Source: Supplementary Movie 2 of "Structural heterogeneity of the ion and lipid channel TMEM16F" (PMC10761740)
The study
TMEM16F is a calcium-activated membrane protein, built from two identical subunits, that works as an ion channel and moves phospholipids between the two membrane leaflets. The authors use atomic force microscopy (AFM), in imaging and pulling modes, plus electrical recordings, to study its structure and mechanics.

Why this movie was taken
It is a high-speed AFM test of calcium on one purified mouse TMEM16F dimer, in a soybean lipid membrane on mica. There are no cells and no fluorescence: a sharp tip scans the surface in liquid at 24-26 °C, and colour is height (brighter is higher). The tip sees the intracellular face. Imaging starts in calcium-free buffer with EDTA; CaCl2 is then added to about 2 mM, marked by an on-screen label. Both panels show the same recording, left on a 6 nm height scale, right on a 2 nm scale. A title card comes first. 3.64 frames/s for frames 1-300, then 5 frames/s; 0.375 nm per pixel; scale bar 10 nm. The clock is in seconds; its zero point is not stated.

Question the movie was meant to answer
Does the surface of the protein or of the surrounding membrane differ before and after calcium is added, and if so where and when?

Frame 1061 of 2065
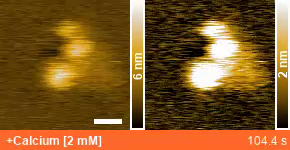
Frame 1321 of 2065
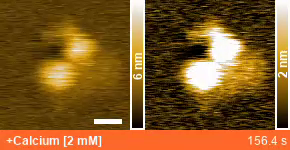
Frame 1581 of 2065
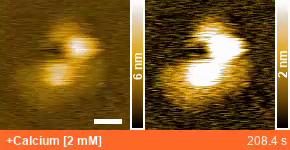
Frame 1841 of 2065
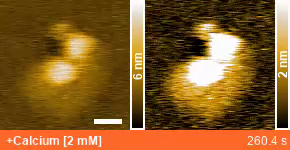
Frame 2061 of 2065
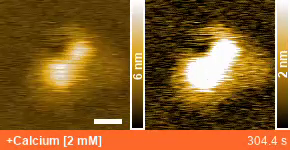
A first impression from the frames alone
A slow, lasting membrane rise about half a nanometre high develops around one dimer over a minute after calcium. Seen: from about 78 s a low diffuse apron becomes lasting. It is clear at 104.4 s, grows to roughly 300-400 nm² late in the movie, and is still there at 304.4 s, while the distant bilayer stays flat. The calcium-free skirt was about 75 nm², with brief peaks near 140 nm². Known: calcium binding and gating are far faster than a minute. Inference: a slow collective step follows, such as leaflet imbalance from scrambling, bilayer thickening or bending, or loss of contact with mica. Half a nanometre over 300 nm² is about 150 nm³, far more than a short disordered protein segment would fill. Calcium bridging of anionic lipids to mica, or damage from prolonged scanning, could also produce it.

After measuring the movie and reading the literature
Membrane beside one scramblase rises after calcium
In one TMEM16F dimer, the membrane beside the protein rose by roughly 0.5-0.75 nm over the minutes after calcium was added and stayed raised, which the source paper already reports and plots; what causes it is untested.

The cause of this change was not tested. There is one dimer, one recording, and no equally long calcium-free scan, so calcium and scan time cannot be separated here.

TMEM16F is a calcium-activated channel that also lets lipids cross between membrane leaflets. The first reader saw a low apron form beside the dimer about a minute after calcium. It is there. Counted beyond 3 nm from the protein, its area is about 14 nm2 early in calcium-free buffer and averages 312 nm2, or 161 nm3, at 250-310 s. The lasting rise begins at 76-78 s at four height thresholds, and all 257 time points after 100 s exceed the calcium-free maximum. The average height is 0.5 nm; local patches reach 0.6-0.75 nm. Bare bilayer in the same frames stays within 0.06 nm of zero in period means.

Several measurements count against a clean calcium step. The protein footprint grew from 145 to about 190-210 nm2 before calcium, the dip became shallower, and the apron was already creeping up; carried forward, that creep would give 74 nm2 late in the movie. It is too small to explain 312 nm2, but slow damage may not be linear. The other movie, a different dimer already in calcium, shows only 1-8 nm2.

A fixed tip artefact fits the far apron poorly, because its outer part changed flank. The outer right patch was raised in 51 of 53 frames at 142-184 s and 3 of 63 at 190-240 s, while the lower left went from 0 of 53 to 55 of 63. Close to the protein the right side stayed partly raised, volume was not conserved, and the anticorrelation fails a shift test. I infer a lipid patch, thickened or lifted from mica. Scrambling, calcium acting on nearby lipid, and scan damage all remain open.

The source paper already contains the finding. Figure 4e plots lipid volume from this recording, rising lastingly from about 80 s, and outlines the patch. The text gives 0.6-0.8 nm and suggests a phase transition or blebbing from scrambling. The legend says two experiments showed it and other molecules did not. Figures 2 and 3 and the supplementary text add no control for it. Membrane thinning at a fungal relative and cell membrane expansion with TMEM16F are related but differ in scale.

What remains new is one partial change of flank, so I score it low.

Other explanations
Causes sum to 100% with scrambling at about 30%.
1. Calcium acting on lipid or mica next to an anchored protein, no scrambling (about 25%). For: 2 mM calcium on mica. Against: distant bilayer flat; another dimer in calcium has no apron. Needs protein-free bilayer plus calcium: not available.
2. Scan damage, partial unfolding or slow drift with scan time (about 20%). For: footprint, dip and weak halo all changed before calcium; growth is largely one-way. Against: rate rises about sevenfold after 80 s; S1 is not lowered and S2 rises; late volume about 160 nm3; authors rejected unfolding because of the area and 2 nm amplitude. Needs a long calcium-free run: not available.
3. Adsorbed soluble material or a mobile protein segment (about 7%). For: moves, rougher than bilayer. Against: large volume, nearly every pixel raised.
4. Tip, feedback or levelling artefact (about 5% for the far apron; likelier for the skirt within 3 nm). For: footprint growth before calcium. Against: lower-left patch appears in 55 of 63 frames while the outer right patch is lost in 60 of 63, which a fixed tip shape or one-sided trailing edge would not give; line-median levelling would lower wide raised rows. No retrace image to test this directly.
5. Unknown (about 13%).

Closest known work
PMC10761740 (source, opened): nearest. Same recording, same apron, its volume curve and height, and a suggested link to scrambling. Left as new: only the change of flank, and the weak change before calcium.
PMC9095706 (opened): afTMEM16 in nanodiscs thins membrane at the groove by about half, with local thickening at the dimer cavity. Same family; differs by static cryo-EM, nanometre scale, and thinning.
PMC6345885 (opened): calcium activation of TMEM16F in Jurkat cells gives membrane expansion alongside scrambling, lost without TMEM16F. Same protein and trigger; differs by whole-cell scale.
PMC11783366 (opened): HS-AFM of bilayers with S100A8; not a scramblase, no such apron in the passages read.
PMC8371123 (abstract only): TMEM16F and membrane reservoirs in cells.
Eight searches gave no other HS-AFM record of a scramblase apron; that is limited to titles and abstracts.

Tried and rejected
- First apron measure (0.25-1.2 nm band) included protein flanks and gave 170-280 nm2 before calcium; replaced by the core-referenced measure.
- Conserved patch passing between flanks: rejected, volume dipped then recovered.
- Regular exchange between flanks: not supported, shift test fraction 0.13. A detrended correlation of -0.69 used smoothed, overlapping data and is not relied on.
- Patch following dimer rotation or image drift: mean angle 53-57 degrees after 100 s and core centroid within about 0.3 nm horizontally and 0.8 nm vertically. Subunit spacing did fall slowly from 12.3 to 11.1 nm, so the dimer was not fully static.
- Frozen or repeated frames: none.
- Movie 1 as a calcium-free control: not valid.

